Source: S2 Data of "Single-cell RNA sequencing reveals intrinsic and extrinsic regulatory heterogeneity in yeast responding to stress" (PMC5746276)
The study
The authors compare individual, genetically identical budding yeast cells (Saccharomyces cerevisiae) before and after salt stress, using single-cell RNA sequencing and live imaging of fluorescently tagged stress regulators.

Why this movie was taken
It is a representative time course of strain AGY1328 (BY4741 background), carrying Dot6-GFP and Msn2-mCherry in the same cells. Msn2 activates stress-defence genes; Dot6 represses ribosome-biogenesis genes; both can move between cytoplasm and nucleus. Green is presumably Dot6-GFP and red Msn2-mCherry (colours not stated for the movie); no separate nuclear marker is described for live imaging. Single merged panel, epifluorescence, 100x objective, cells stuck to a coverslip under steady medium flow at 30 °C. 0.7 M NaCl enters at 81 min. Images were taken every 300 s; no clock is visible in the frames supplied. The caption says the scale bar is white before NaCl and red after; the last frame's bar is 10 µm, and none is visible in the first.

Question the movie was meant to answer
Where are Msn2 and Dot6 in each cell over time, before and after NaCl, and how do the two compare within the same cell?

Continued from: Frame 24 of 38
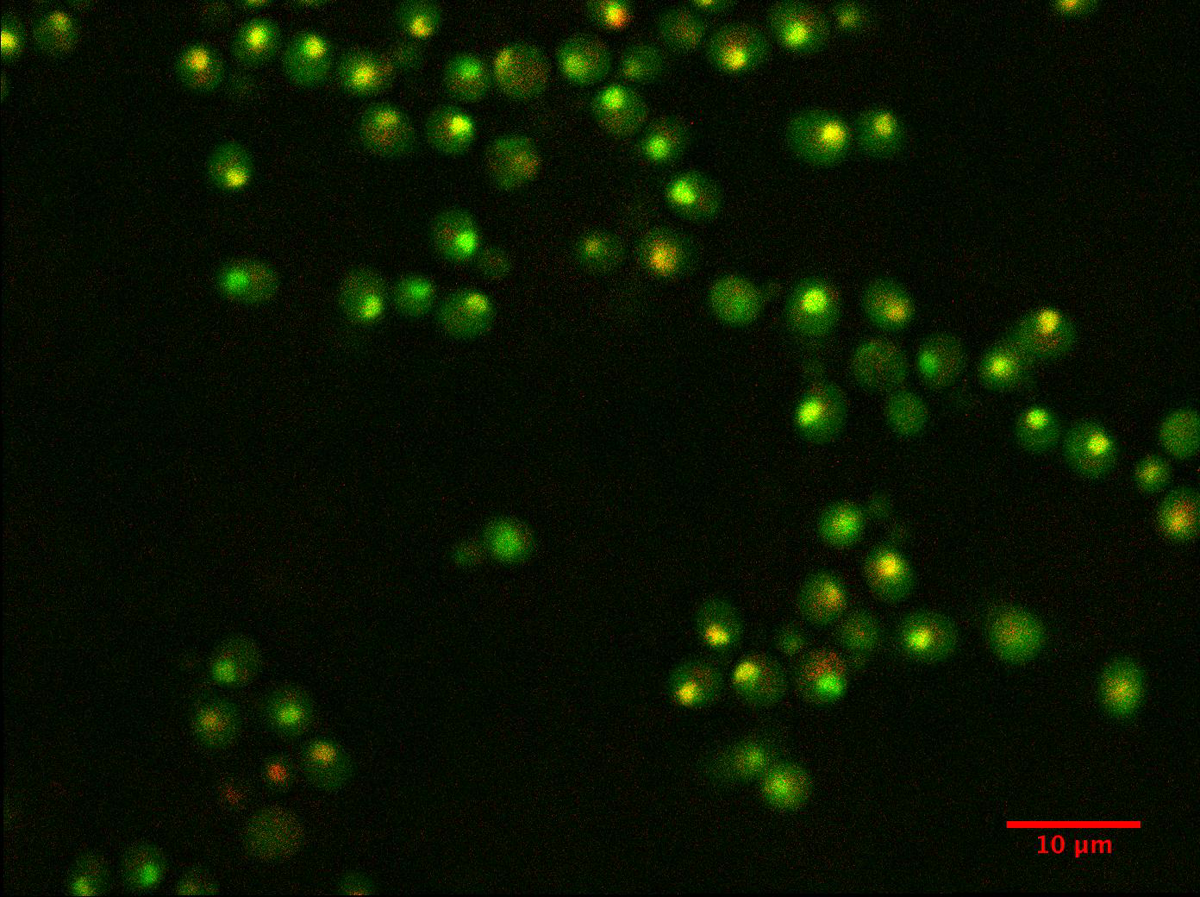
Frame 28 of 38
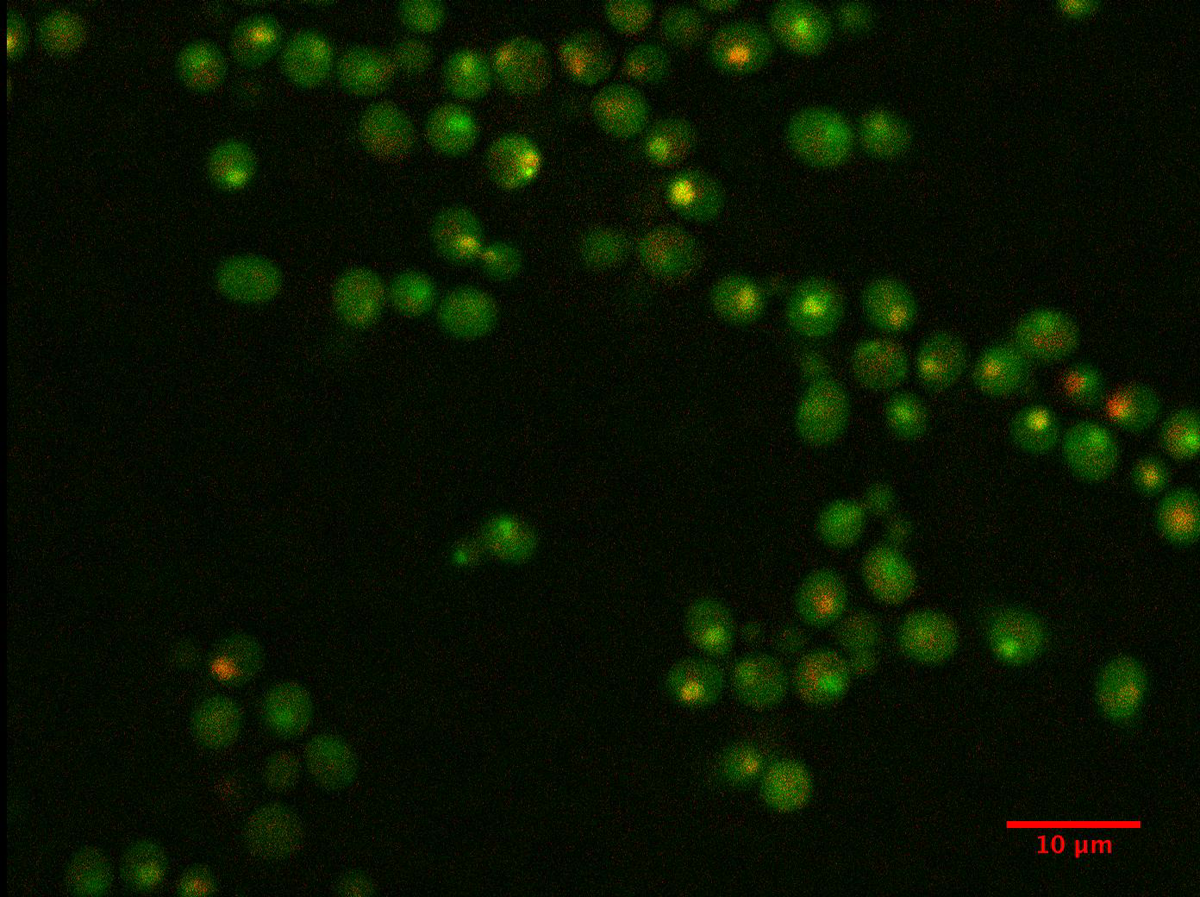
About 54 minutes into salt, the shared nuclear response is ending, though unevenly. Joint foci weaken across the field over these 20 minutes: about half of the cells still hold one, down from more than four in five, and most are fainter. Cell outlines have recovered to about 90% of their pre-salt area over the same period, so water balance is being restored as both regulators are exported, presumably after rephosphorylation. Some buds look larger. In one budded mother the joint focus now straddles the bud neck, with a second spot just inside the bud, which fits a nucleus passing into the bud and suggests division is resuming.

The order of exit differs. In one mother Msn2 fades first and Dot6 follows within about 15 minutes. In another, Dot6 fades while Msn2 remains, then both disperse, so Dot6 outlasting Msn2 is a tendency rather than a rule.

Individual pulses are reappearing too. One cell in the upper cluster regains a strong joint focus lasting several images, while another gains a focus that ends mostly Dot6. PKA and TORC1 activity probably still fluctuates separately in each cell. Two newly arrived cells carry Msn2-rich, Dot6-poor patches, possibly vacuolar, but their earlier history is unknown.

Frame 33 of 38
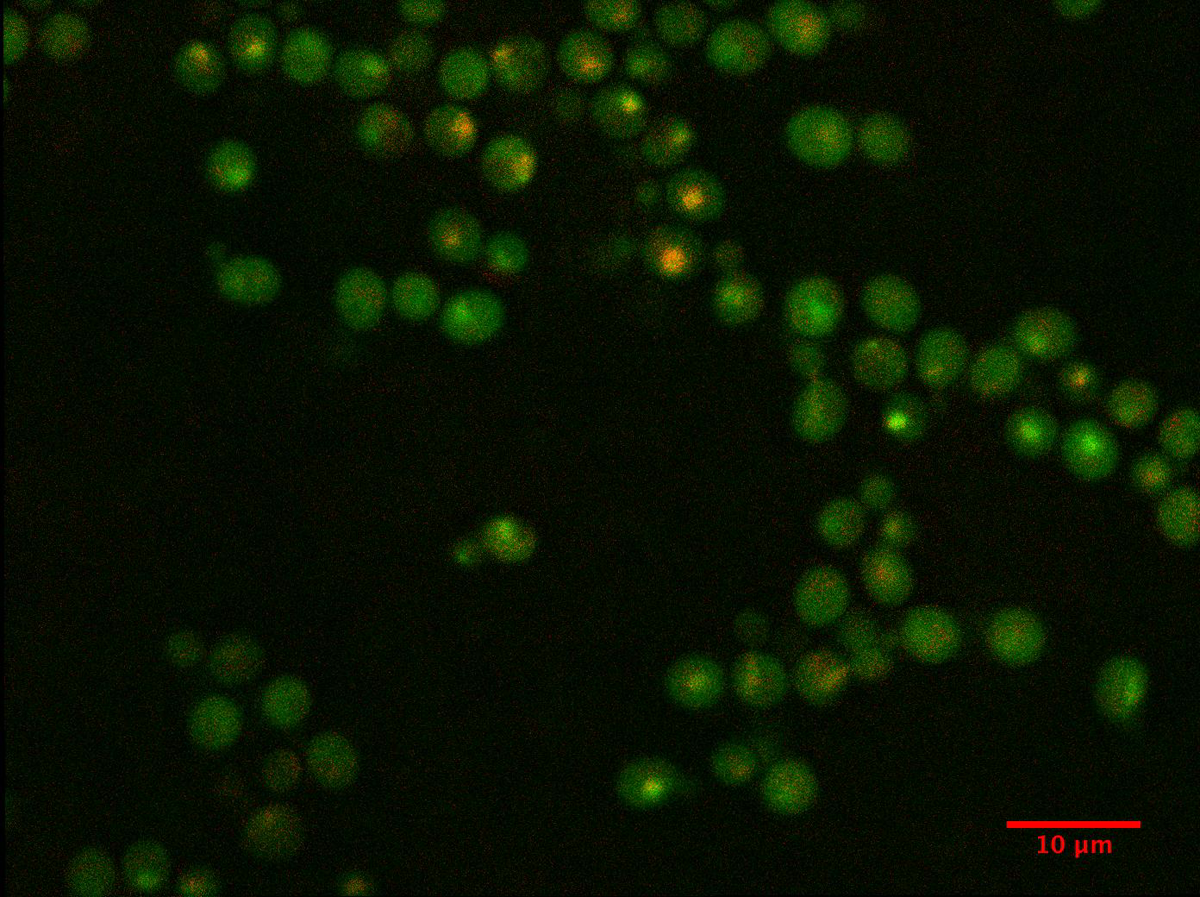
About 79 minutes into salt, cells have largely regained their size and are budding again, but their stress regulators have not gone back to the pre-salt quiet. Outlines are about 92 to 95% of their original area, several buds are larger, and the oval cell on the left has a new small one. Yet roughly half of the cells still show a Dot6 focus, usually weak, against about one in seven just before salt. PKA and TORC1-Sch9 signalling has probably recovered only partly, or fluctuates more, while salt remains. In the mother whose focus straddled the bud neck, the bud then held its own joint focus and the mother another, so a nucleus was probably delivered to the bud while carrying Msn2 and Dot6.

Pulses still differ. One cell in the right-hand chain gathered Msn2 and Dot6 strongly, then lost the focus within about 10 minutes. Just below that chain, a small cell built up Dot6 and Msn2 together. The large mother of a nearby pair kept and strengthened a Dot6 focus with little Msn2 except for one overlap at about 155 minutes. Elsewhere, a cell with a new small neighbour formed a Msn2-rich focus late. In a lower-cluster cell Msn2 left before Dot6.

The Msn2-rich patches I called possibly vacuolar dispersed or gave way to smaller joint foci, which favours reversible nuclear Msn2 in at least some of those cells.

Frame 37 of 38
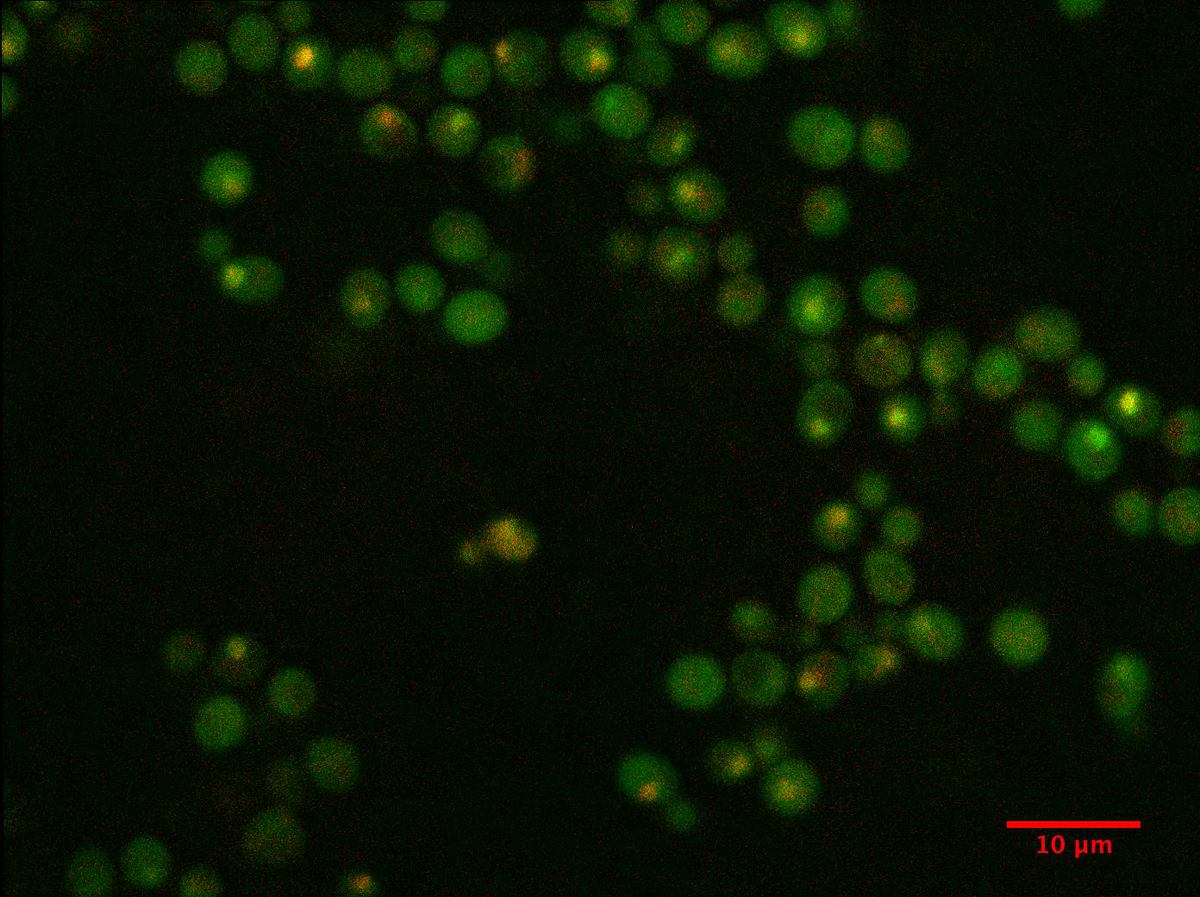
About 99 minutes into salt, growth continues while individual cells still pulse Msn2 and Dot6, so adaptation has not silenced their signalling. The left oval mother's bud has enlarged clearly, and her joint focus lies on the bud-facing side, probably a nucleus positioned for division. Such pulses therefore need not stop budding.

Timing varies. One cell in the right-hand chain shows a joint focus in a single image, while another gains one abruptly in the latest; a top-row cell has kept its focus about 15 minutes. In two neighbours below the chain, Msn2 fades while Dot6 lingers about 5 minutes, then both disperse. The chain's large cell remains Dot6-rich with little Msn2 throughout, while its smaller partner finally releases Dot6. Dot6 probably tolerates partial PKA or TORC1 recovery in these cells, prolonging restraint on ribosome building.

The isolated budded cell nearly doubles its mCherry signal throughout body and bud over these 20 minutes, while its Dot6-GFP stays level. This is not simple nuclear import. Broad autofluorescence from a dying cell would probably raise the GFP channel too, so more Msn2-mCherry, or its release into a failing vacuole, is also possible.

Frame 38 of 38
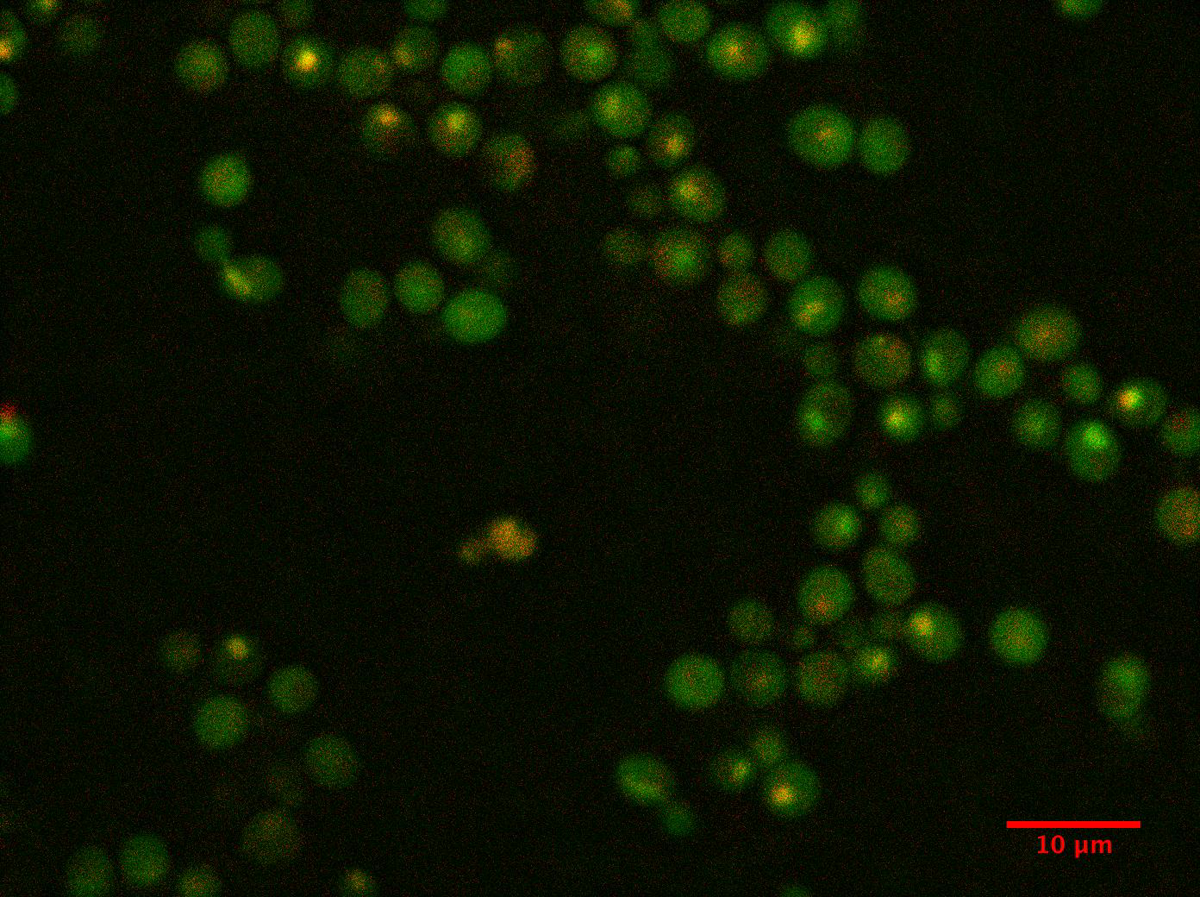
About 104 minutes into salt, adapted cells are still dividing, and Msn2 and Dot6 keep moving on each cell's own schedule. In the left oval mother, the compact joint focus has stretched into a streak reaching the bud neck. This is probably her nucleus entering the bud, supporting the earlier guess that it was positioned for division.

In two cells below and left of the chain, Msn2 fades within this interval while weaker Dot6 foci remain, as if Dot6 again tolerates partial PKA or TORC1 recovery. One lower-cluster cell gains a joint focus, while a nearby cell gains a Msn2 patch without matching Dot6; the mCherry background rises across the field in this last image, so that lone patch is weak evidence. The chain's recent joint focus persists, and its large neighbour stays Dot6-rich.

Over the whole movie, strong salt stress aligned both regulators in most cells, with Msn2 a few minutes ahead of Dot6 going in and more often first to leave. Before salt and after adaptation they were often uncoupled, and foci stayed commoner at the end than before salt. Shared upstream signals with different sensitivities, import or export rates could explain this; localisation alone cannot tell which.

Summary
Msn2 and Dot6 carry growth and stress signals into the nucleus: low PKA and TORC1-Sch9 activity is known to favour entry, switching on defence genes and repressing ribosome building. From 0 to about 75 min, cells budded and grew with both proteins mostly cytoplasmic, broken by scattered pulses, often of one protein alone, though touching cells sometimes pulsed Dot6 together. NaCl entered at about 80 min: outlines shrank by about 15%, then a fifth. Msn2 moved first, already gathering in most cells in the first salt image, while Dot6 followed within 5 min. By 90 min nearly every in-focus cell held both in one compact focus, so existing protein was probably imported. Between about 105 and 150 min cells released them at individual times, Msn2 more often first, while outlines recovered to about 95% of their original area, probably as glycerol accumulated. Buds enlarged, but foci stayed commoner to 185 min than before salt. Strong stress thus overrode cell-to-cell differences that reappeared with adaptation. PKA, TORC1 and glycerol were not imaged, so their roles here come from other work.

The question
The movie answers this largely. Before salt, both proteins were mainly cytoplasmic with occasional, probably nuclear, foci; a clear Dot6 focus was present in about 5 to 25% of cells (frames 1 to 16). In the first salt image Msn2 was concentrated at the site of the later joint focus in about four in five cells, Dot6 in about a quarter (frame 17). Five to ten minutes later they shared one focus in over nine in ten (frames 18 and 19). Joint foci fell to about four in five by 115 min and half by 135 min (frames 24 and 28), then lingered or recurred in about a third to half (frames 33 and 38). Within a cell, agreement was strongest during acute stress. On exit, Dot6 outlasted Msn2 in 44 of 69 followed cells and the reverse held in 12, though the margin depends on the cut-off. Msn2-only patches before salt mostly lay away from that site, so many were probably vacuolar. Five-minute sampling, no nuclear marker, focus drift and a merged display limit exact timing.

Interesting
1. One mother in the right-hand chain concentrated Dot6 with little Msn2 at 0 and again at 50 min, joined the shared response, and then never fully released Dot6: it was weakest near 135 min and strengthened to 185 min, while Msn2 fell away except briefly at 155 min. She may have a lasting signalling bias. Confidence is low: one cell. Longer tracking with PKA and TORC1 reporters could test for memory.

2. Nuclear Msn2 and Dot6 may be compatible with nuclear division. One mother's joint focus straddled her bud neck at 135 min, and by 150 min mother and bud each held one; the left oval mother's focus stretched to her bud neck at 185 min. The bud growth is clear; the nuclear reading is moderately sure. A histone or nuclear-envelope marker with faster imaging would test it.

3. The isolated budded cell took up a shared focus at 90 min, yet it and its bud hardly grew from 75 to 185 min, and its mCherry signal rose about threefold from 150 min, filling mother and bud while GFP stayed level. It may have failed to adapt and be dying. The arrest is fairly sure, the cause is not. A viability dye and an untagged strain would separate death or autofluorescence from Msn2 accumulation.

